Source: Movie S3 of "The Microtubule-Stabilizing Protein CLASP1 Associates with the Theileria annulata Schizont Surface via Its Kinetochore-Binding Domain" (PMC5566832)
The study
T. annulata lives as a multinucleated schizont free in the cytoplasm of bovine leukocytes and makes them proliferate continually. The authors study how host microtubule-associated proteins relate to the schizont, using TaC12 cells (T. annulata-infected bovine macrophages) expressing GFP-tagged full-length or truncated CLASP1, a microtubule-stabilizing protein.

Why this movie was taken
It is part of the tests of separate CLASP1 domains. Live TaC12 cells express GFP-CLASP1 1256-1538 (the kinetochore-binding domain); green reports where this fragment is. The grey image appears to be transmitted light. The paper does not say whether these cells were transiently transfected or lentivirally transduced. Single panel, scale bar 10 µm. The clock runs from 0 to about 180 min (last label partly overprinted). The caption says one image every 2 min for 3 h, but the file has 61 frames, which would fit about 3 min per frame.

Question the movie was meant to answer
Where is this CLASP1 fragment in infected cells over time, and how do the fragment and the cells expressing it behave over the host cell cycle?

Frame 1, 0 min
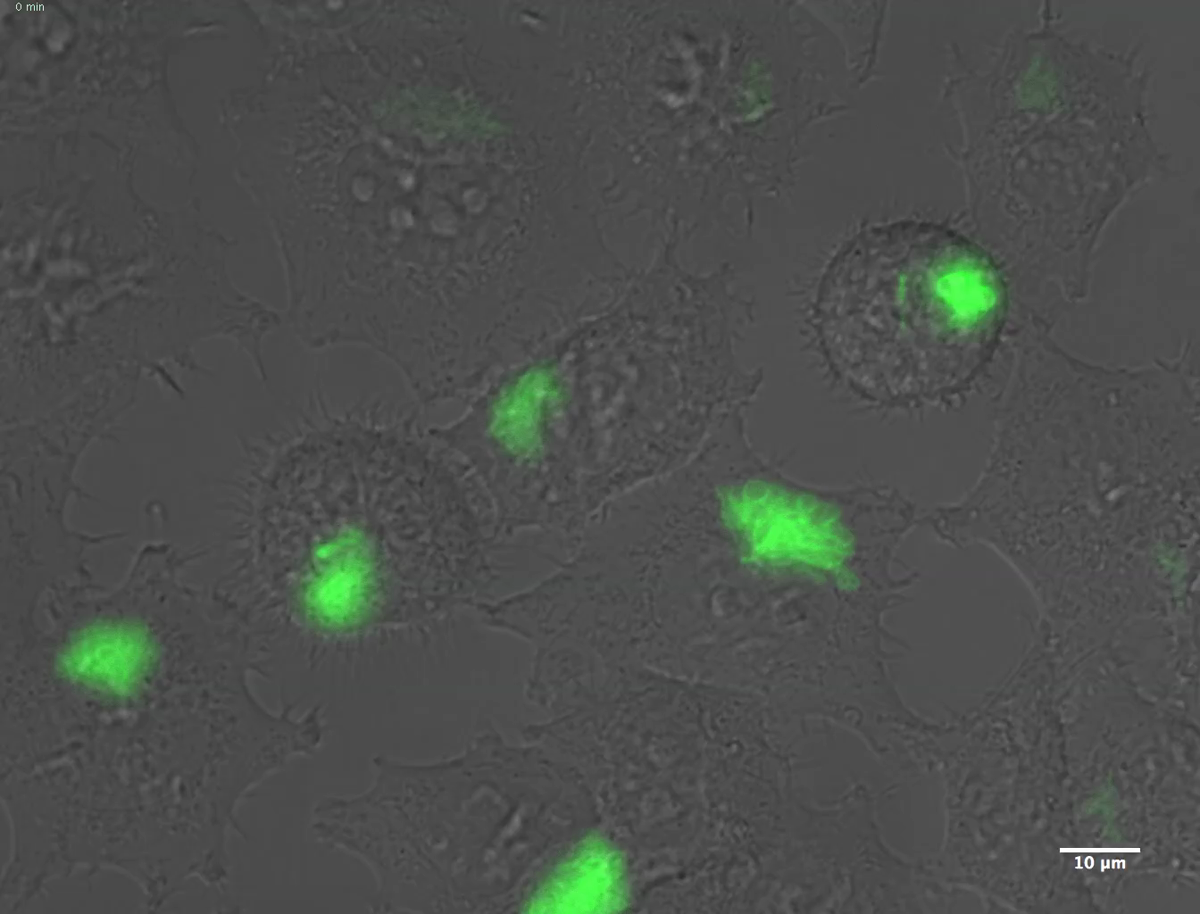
The cells here are bovine macrophages, each normally housing a *Theileria annulata* schizont free in the cytoplasm. Earlier work showed that the schizont's membrane gathers host microtubule-binding proteins, including CLASP1, and that spindle microtubules help position the parasite so that both daughter cells inherit part of it. Full-length CLASP1 stabilizes microtubules and acts at kinetochores in mitosis. The experiment asks whether its kinetochore-binding region alone can find the parasite, and whether it stays there through division.

At the start, the fragment is already concentrated in one compact mass per expressing cell, usually beside the nucleus, with little visible along microtubules or in the surrounding cytoplasm. In one flat cell, the mass shows curved outlines and folds, as expected if the fragment coats a lobed schizont surface; no parasite marker confirms this. Cells differ widely in expression, from bright to barely detectable.

Most cells are spread and probably in interphase. One is tightly rounded and fringed with short fibres, so it is probably in mitosis. Its bright mass lies off-centre, with a thin line of fragment alongside: perhaps kinetochores on a metaphase plate seen edge-on, or a strip of parasite surface. A second, broader domed cell may be entering or leaving division.

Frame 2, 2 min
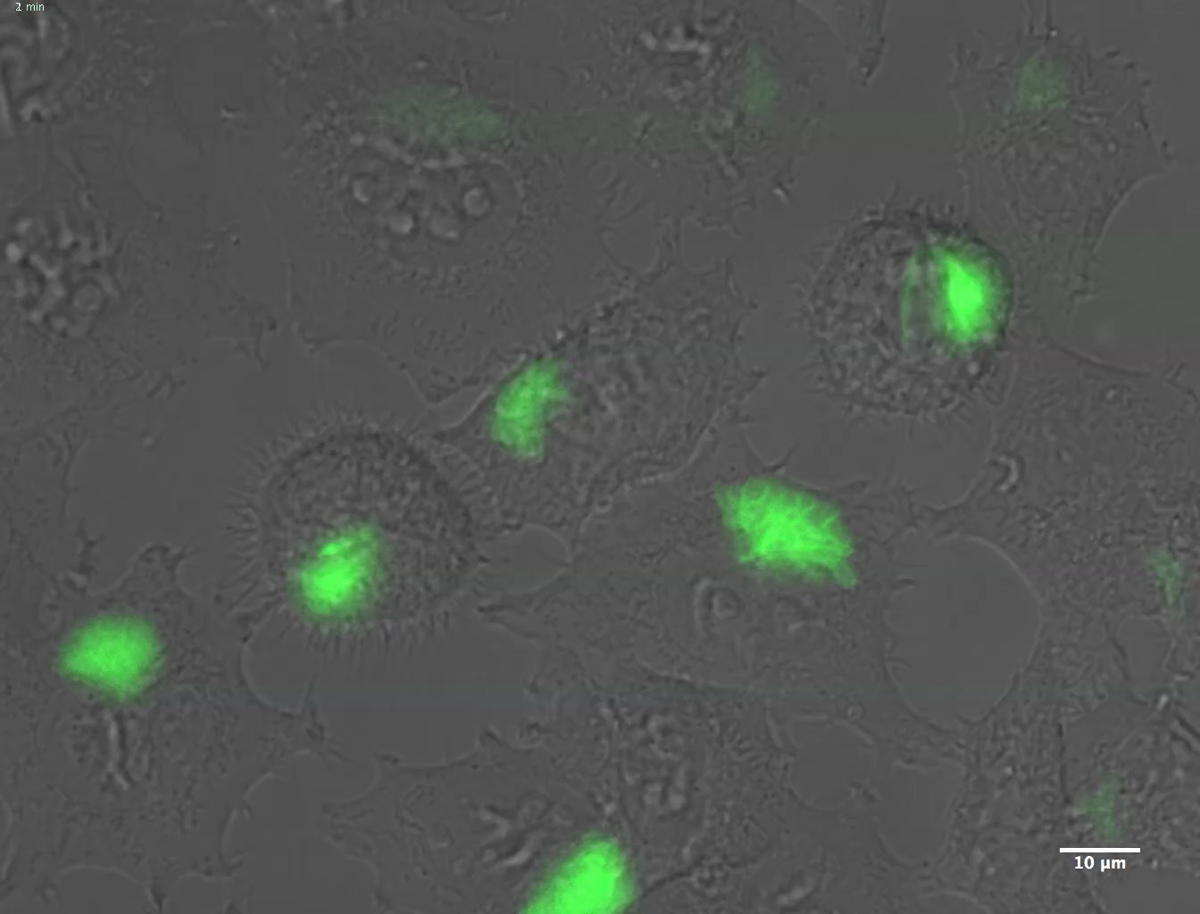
The rounded, probably mitotic cell is reshaping the structure that carries the fragment, while the spread cells hold theirs still. Within minutes its compact mass has become a taller, tapered body, and the faint strip beside it is now a longer, shallow arc running nearly parallel, both within a smoother zone that granular organelles largely avoid. Spindle microtubules pulling on the schizont could produce this. The strip could instead be kinetochores on a plate, but its length and continuity also fit a stretched parasite surface, and without a DNA or parasite marker I cannot choose. A small focal shift, suggested by changed texture in several cells, could explain part of the difference.

The broader domed cell keeps its fringe of probable retraction fibres and its single mass, now slightly more compact, so its direction through the cycle remains unclear. In spread cells, bright or dim, the fragment stays in place beside the nucleus, consistent with stable binding to the schizont rather than transient clustering.

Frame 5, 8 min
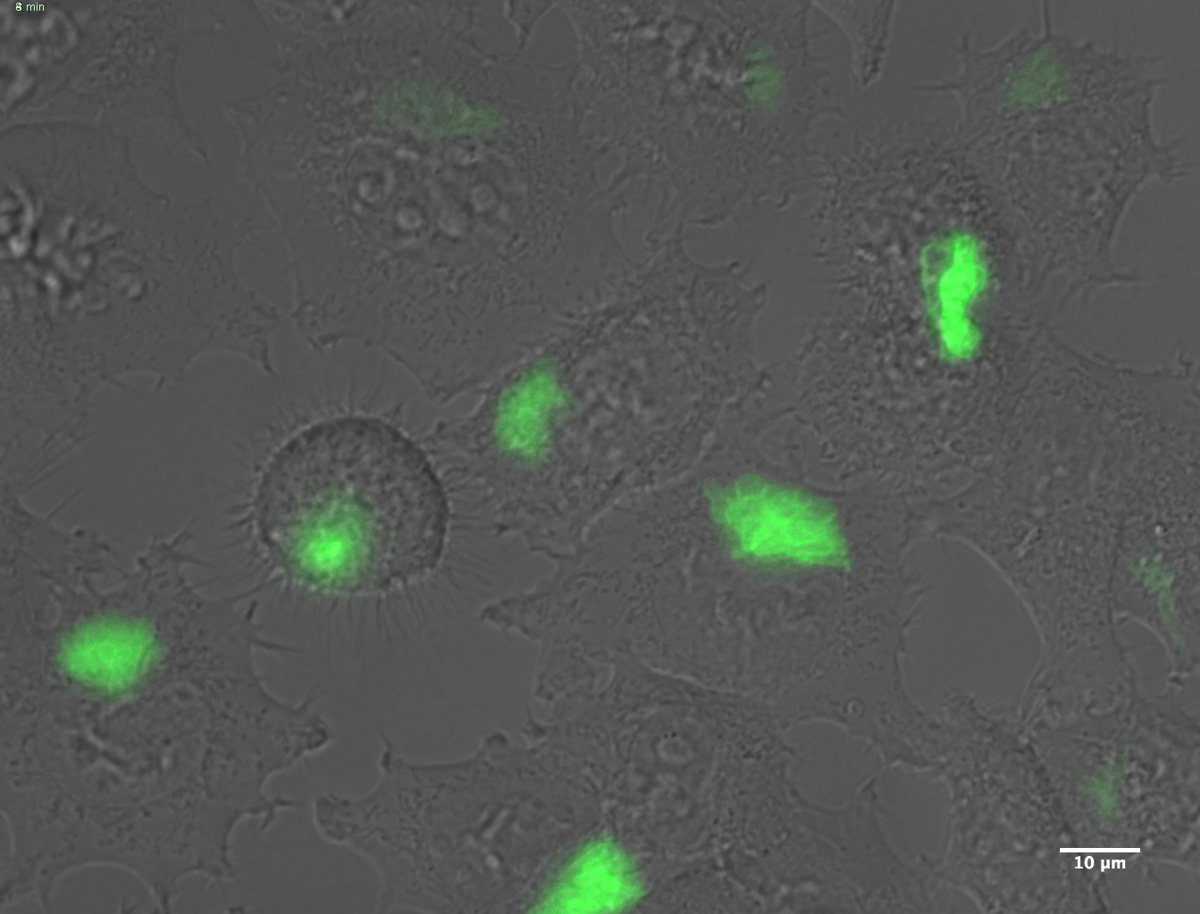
The rounded cell has probably entered anaphase, carrying its fragment-coated structure into the stretch. It began to lengthen within one frame of the last view, then pulled into two granular lobes with a waist between them, probably the closing furrow. The fragment mass lengthened along the same axis, from about 12 to 17 µm, and now spans the region between the lobes, with a narrowing partway along and a small loop at one side. A metaphase plate would lie across the division axis, but the strip ran along it and merged with the mass, so it was more likely schizont surface aligned with the spindle. Earlier work found central spindle microtubules bundled lengthwise along the schizont at anaphase (PMC2946958), which could stretch it between the future daughters, though neither microtubules nor DNA is labelled here.

The domed cell is now clearly rounding up, probably entering mitosis: its margin has drawn inward and its edge steepened, leaving longer retraction fibres. Its fragment stays in one mass; the haze around it may be defocus as the cell thickens. Spread cells keep their masses essentially unchanged, so the reshaping accompanies division.

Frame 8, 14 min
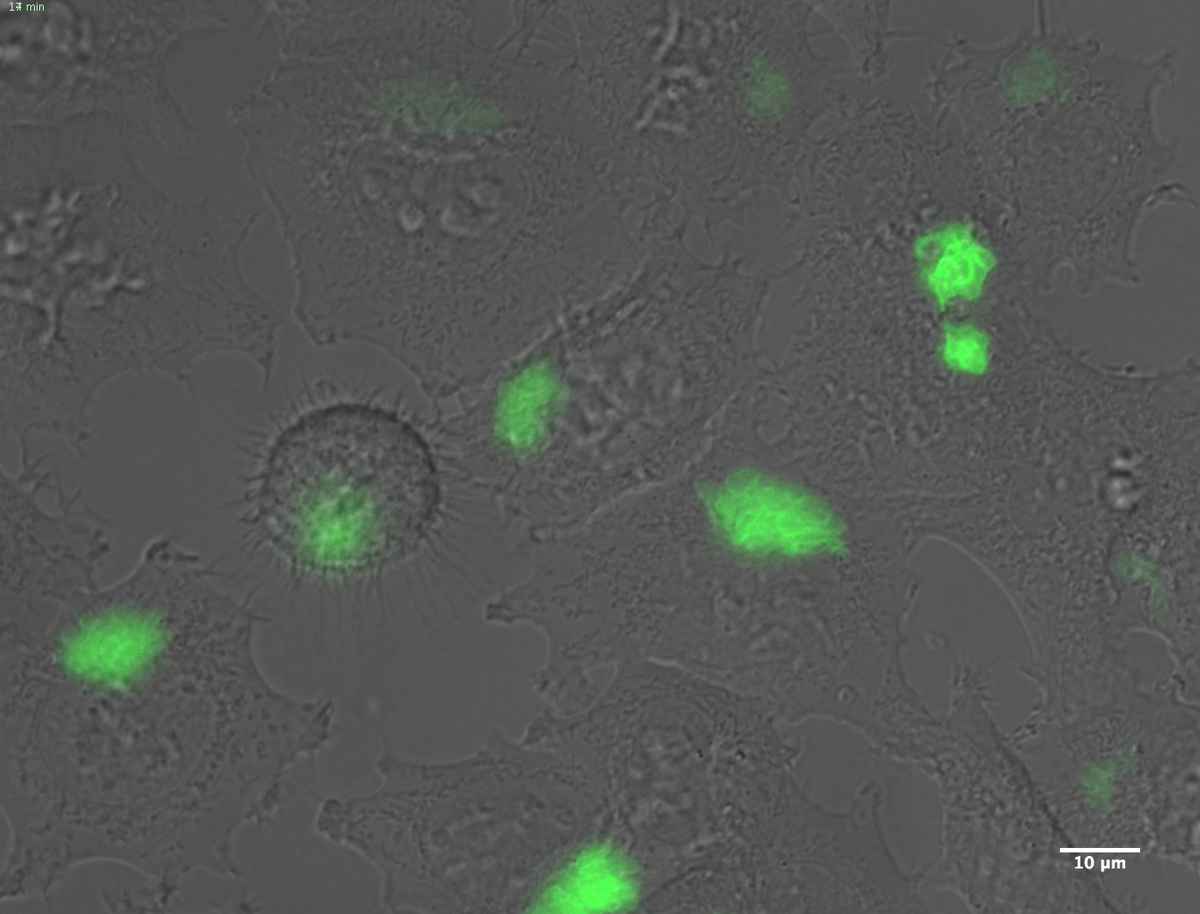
The dividing cell has split its fragment-coated structure into two unequal parts, probably as cytokinesis completes the parasite's partition. The waist seen earlier first thinned to a strand, which parted within a few minutes, leaving a tapered tip on the larger piece facing the gap. Both pieces stay close to the division site rather than moving to the far poles. This fits earlier work placing the schizont along the central spindle, where the closing furrow can sever it, though the furrow itself is hard to see here. The larger piece now shows loops and folds, and both remain bright, so the fragment apparently stays bound throughout division. The granular lobes are already losing contrast as the probable daughters flatten.

The domed cell has rounded further, with a smaller, darker outline. Its fragment has changed from a bright focus to a broader, mottled patch; the schizont may be loosening before spindle alignment, but greater cell height and defocus could contribute. Spread cells hold their masses steady.

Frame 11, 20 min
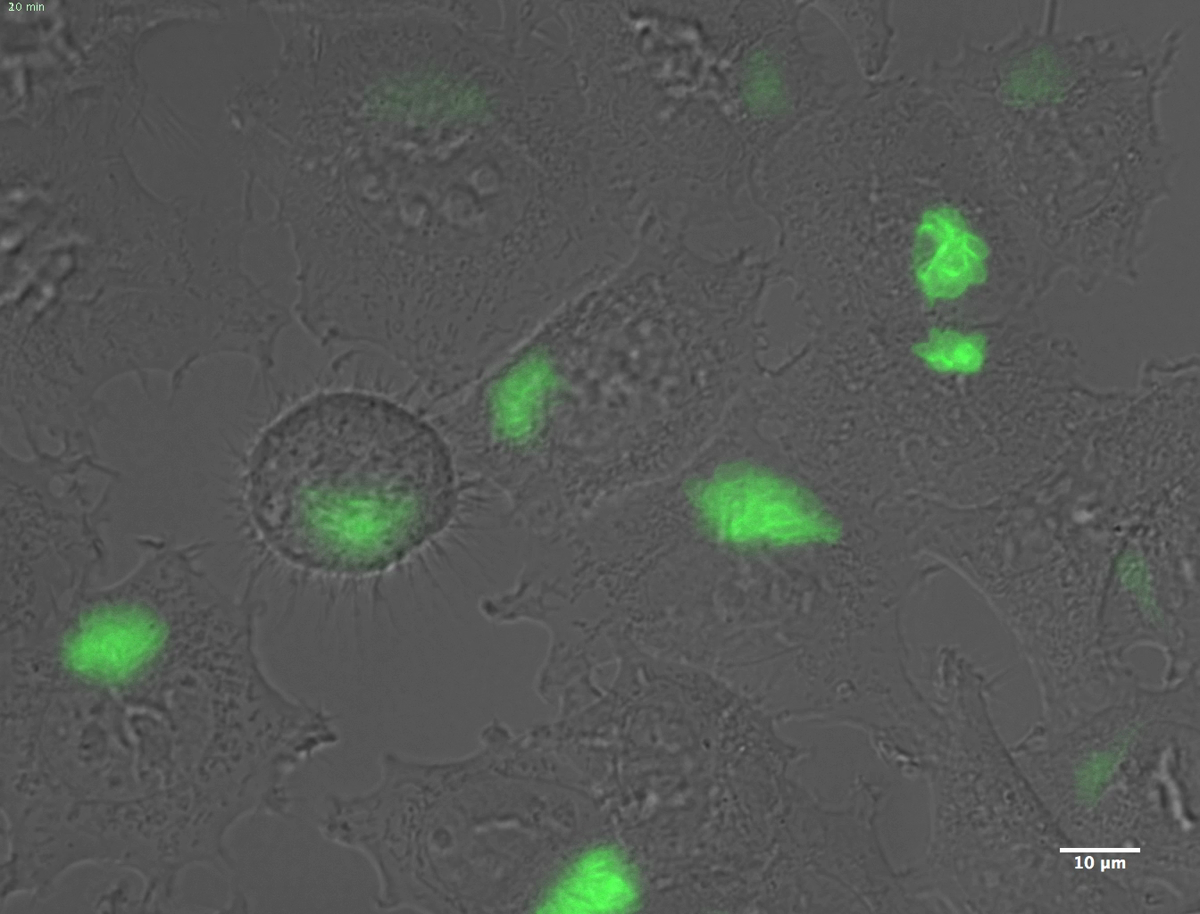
The two inherited pieces are reshaping after their release from the stretch of division. The larger has drawn its tapered tip back and opened into a compact body edged by bright folds around darker pockets. The smaller has flattened and widened across the division axis, so the gap between them has grown slightly. Bright outlines around darker interiors support binding at the parasite's surface rather than throughout it, though no parasite marker confirms this. Their cells have lost the granular lobes and look spread again, consistent with mitotic exit.

The domed cell is probably starting anaphase elongation. It has widened along one axis from about 23 to 26 µm with little change along the other, and its round fragment patch has become a broad band, about 14 µm long, on that same axis, mostly in the last few minutes. The schizont may be lining up along the spindle, as the first cell's did, but no spindle is visible. Focus nearer the cell's equator could enlarge the outline, but would not by itself elongate the patch.

Spread cells hold their masses in place, and the central cell's mass is losing its ragged outline and growing a point at one end.

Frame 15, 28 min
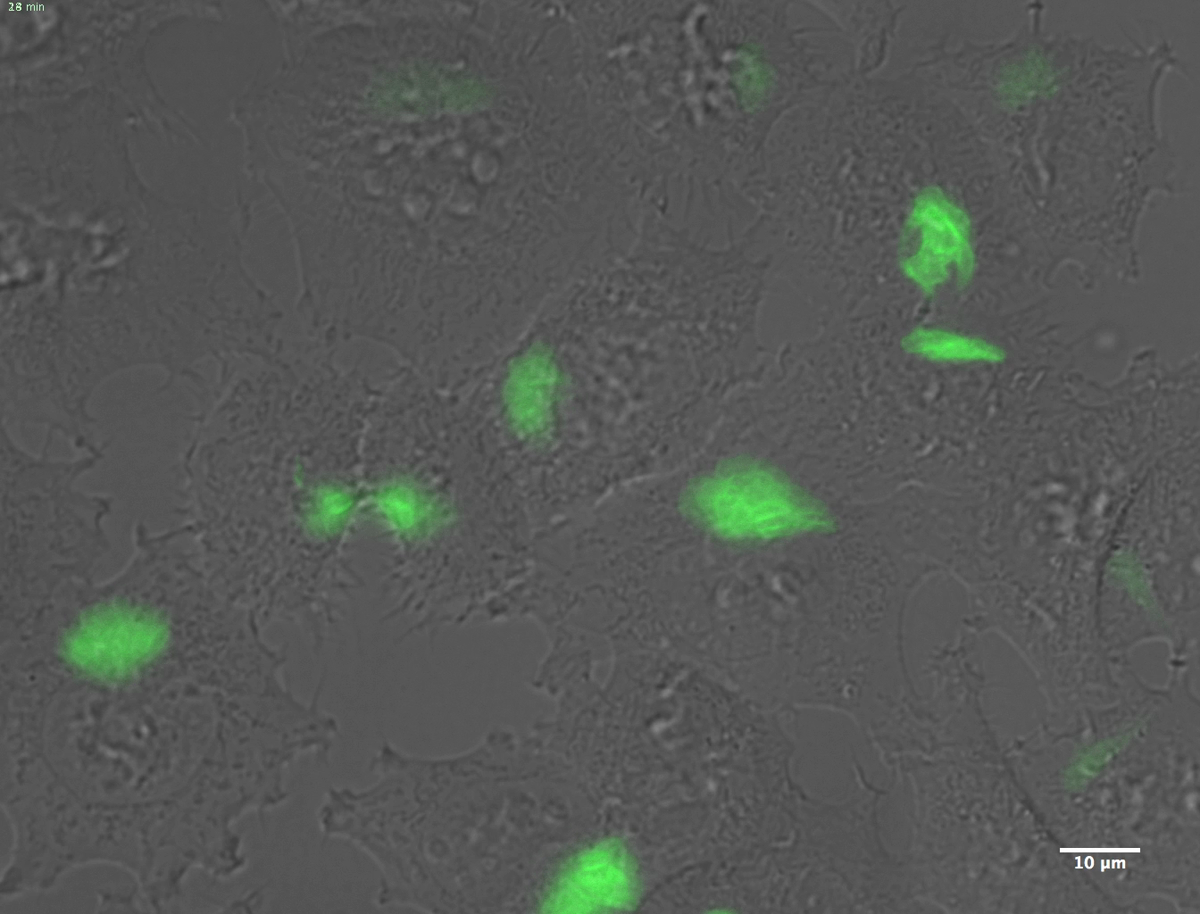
The domed cell has divided, partitioning its fragment-coated structure between two daughters. A furrow cut in mainly from the side opposite the fragment while the band tightened along the division axis. Within minutes the band pinched, and it is now two pieces tapering toward each other across the new cell boundary, perhaps still joined by a faint strand. The shares are unequal, roughly 3 to 2, but less so than the 2 to 1 split of the first division. This second division repeats the first: the probable schizont spans the midzone and is apparently severed as the furrow closes, with the fragment still attached. The daughters have already flattened and lost their dark, steep edges.

In the earlier pair, the smaller piece has stretched into a thin spindle about 13 µm long across the old division axis, and the larger has lengthened, with open pockets. Rebuilding interphase microtubules may be drawing them out.

Spread cells keep their masses beside the nucleus, but the central cell's is slowly turning and smoothing, so slow reshaping is not confined to dividing cells.

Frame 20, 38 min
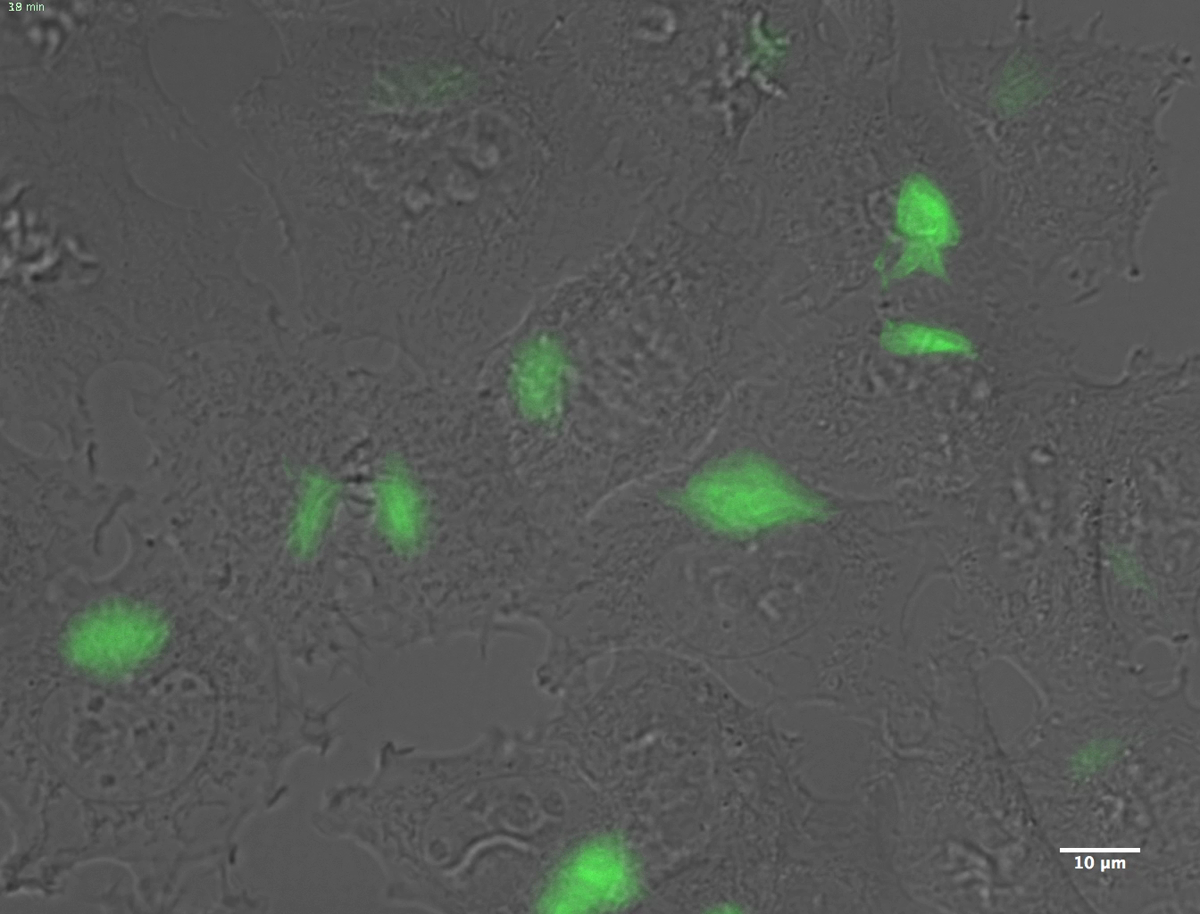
The newly divided daughters have finished separating their parasite pieces, and each piece is now reshaping within its own cell. The tapers that pointed at each other withdrew over the first few minutes, with no fragment strand left between them. Both pieces then lengthened into rods about 11 µm long, lying across the division axis and flanking dark material at the boundary, possibly the midbody. The smaller piece of the earlier pair took the same orientation, so this looks like a repeated post-division step. The pieces may be squeezed between the re-forming nucleus and the new boundary, or drawn out by rebuilding microtubules; neither is labelled.

In the earlier pair, the larger piece has condensed into a dense, rounded body, closing its pockets while keeping a skirt of pointed extensions toward its sister. Its remodelling therefore outlasts division by over 20 min. The smaller piece has slightly shortened and thickened.

In one spread cell, in the middle of the group, the mass has become a smooth diamond drawn to a point at each end, having turned about 20° since the start, so interphase schizonts can also reshape slowly, perhaps under pull from host microtubules. The other spread cells hold their masses beside the nucleus.

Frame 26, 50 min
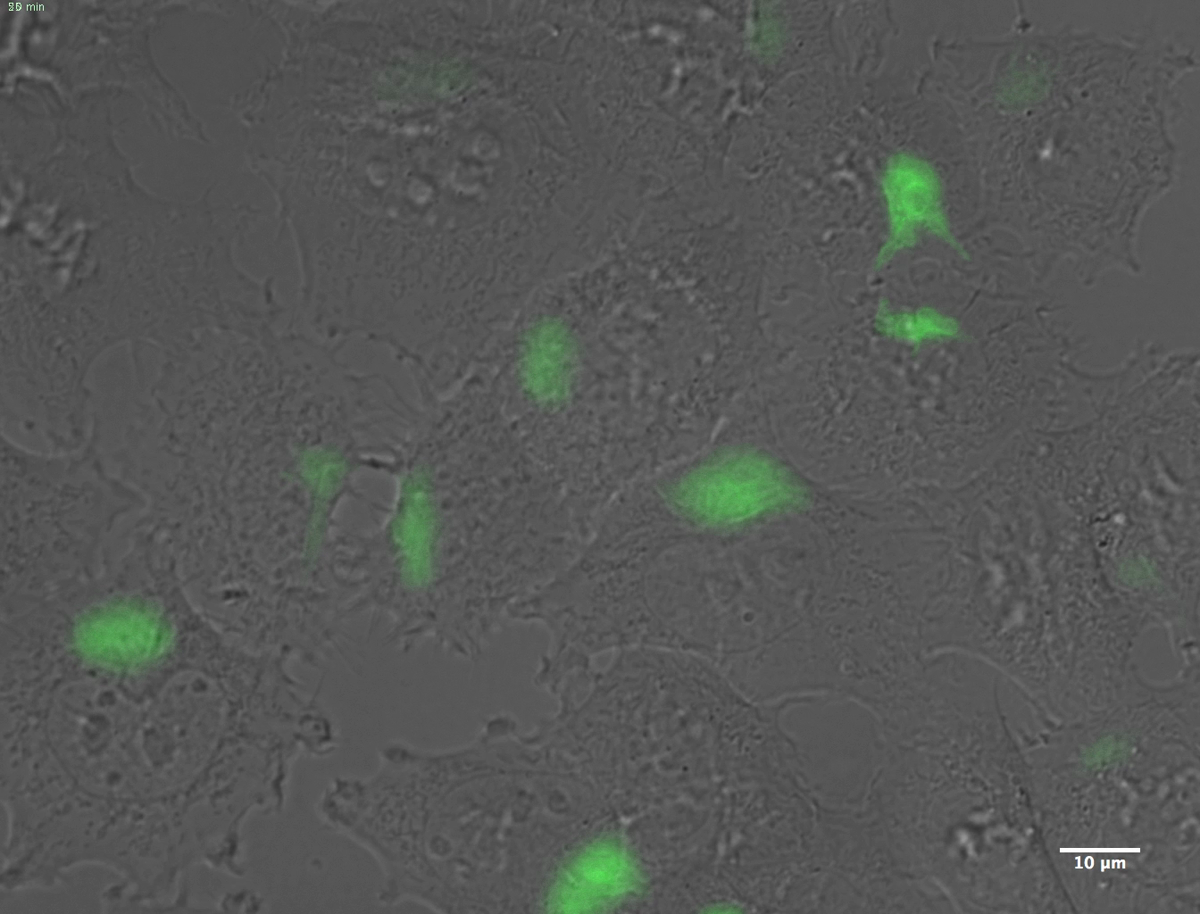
The second pair of daughters is pulling apart but probably still joined by an intercellular bridge, while each remodels its inherited parasite piece. Clear space has opened between them, and the dark material at their boundary has been drawn into a thin line spanning it, which strengthens the midbody reading. One schizont piece has gathered into a broad head near the bridge with a faint, thin tail. Its sister has kept lengthening and is now an approximately 15 µm rod along the facing edge. Microtubules near the bridge could hold or pull these ends, but cell spreading could also deform them.

In the earlier pair, the larger piece's skirt has resolved into two prongs reaching toward its sister, so the rounded, condensed form was only a passing stage. One prong and a frayed end of the smaller piece flank a dark spot, possibly a midbody remnant. The fragment remains concentrated on the changing structures, consistent with lasting surface binding. Spread cells keep their masses in place.

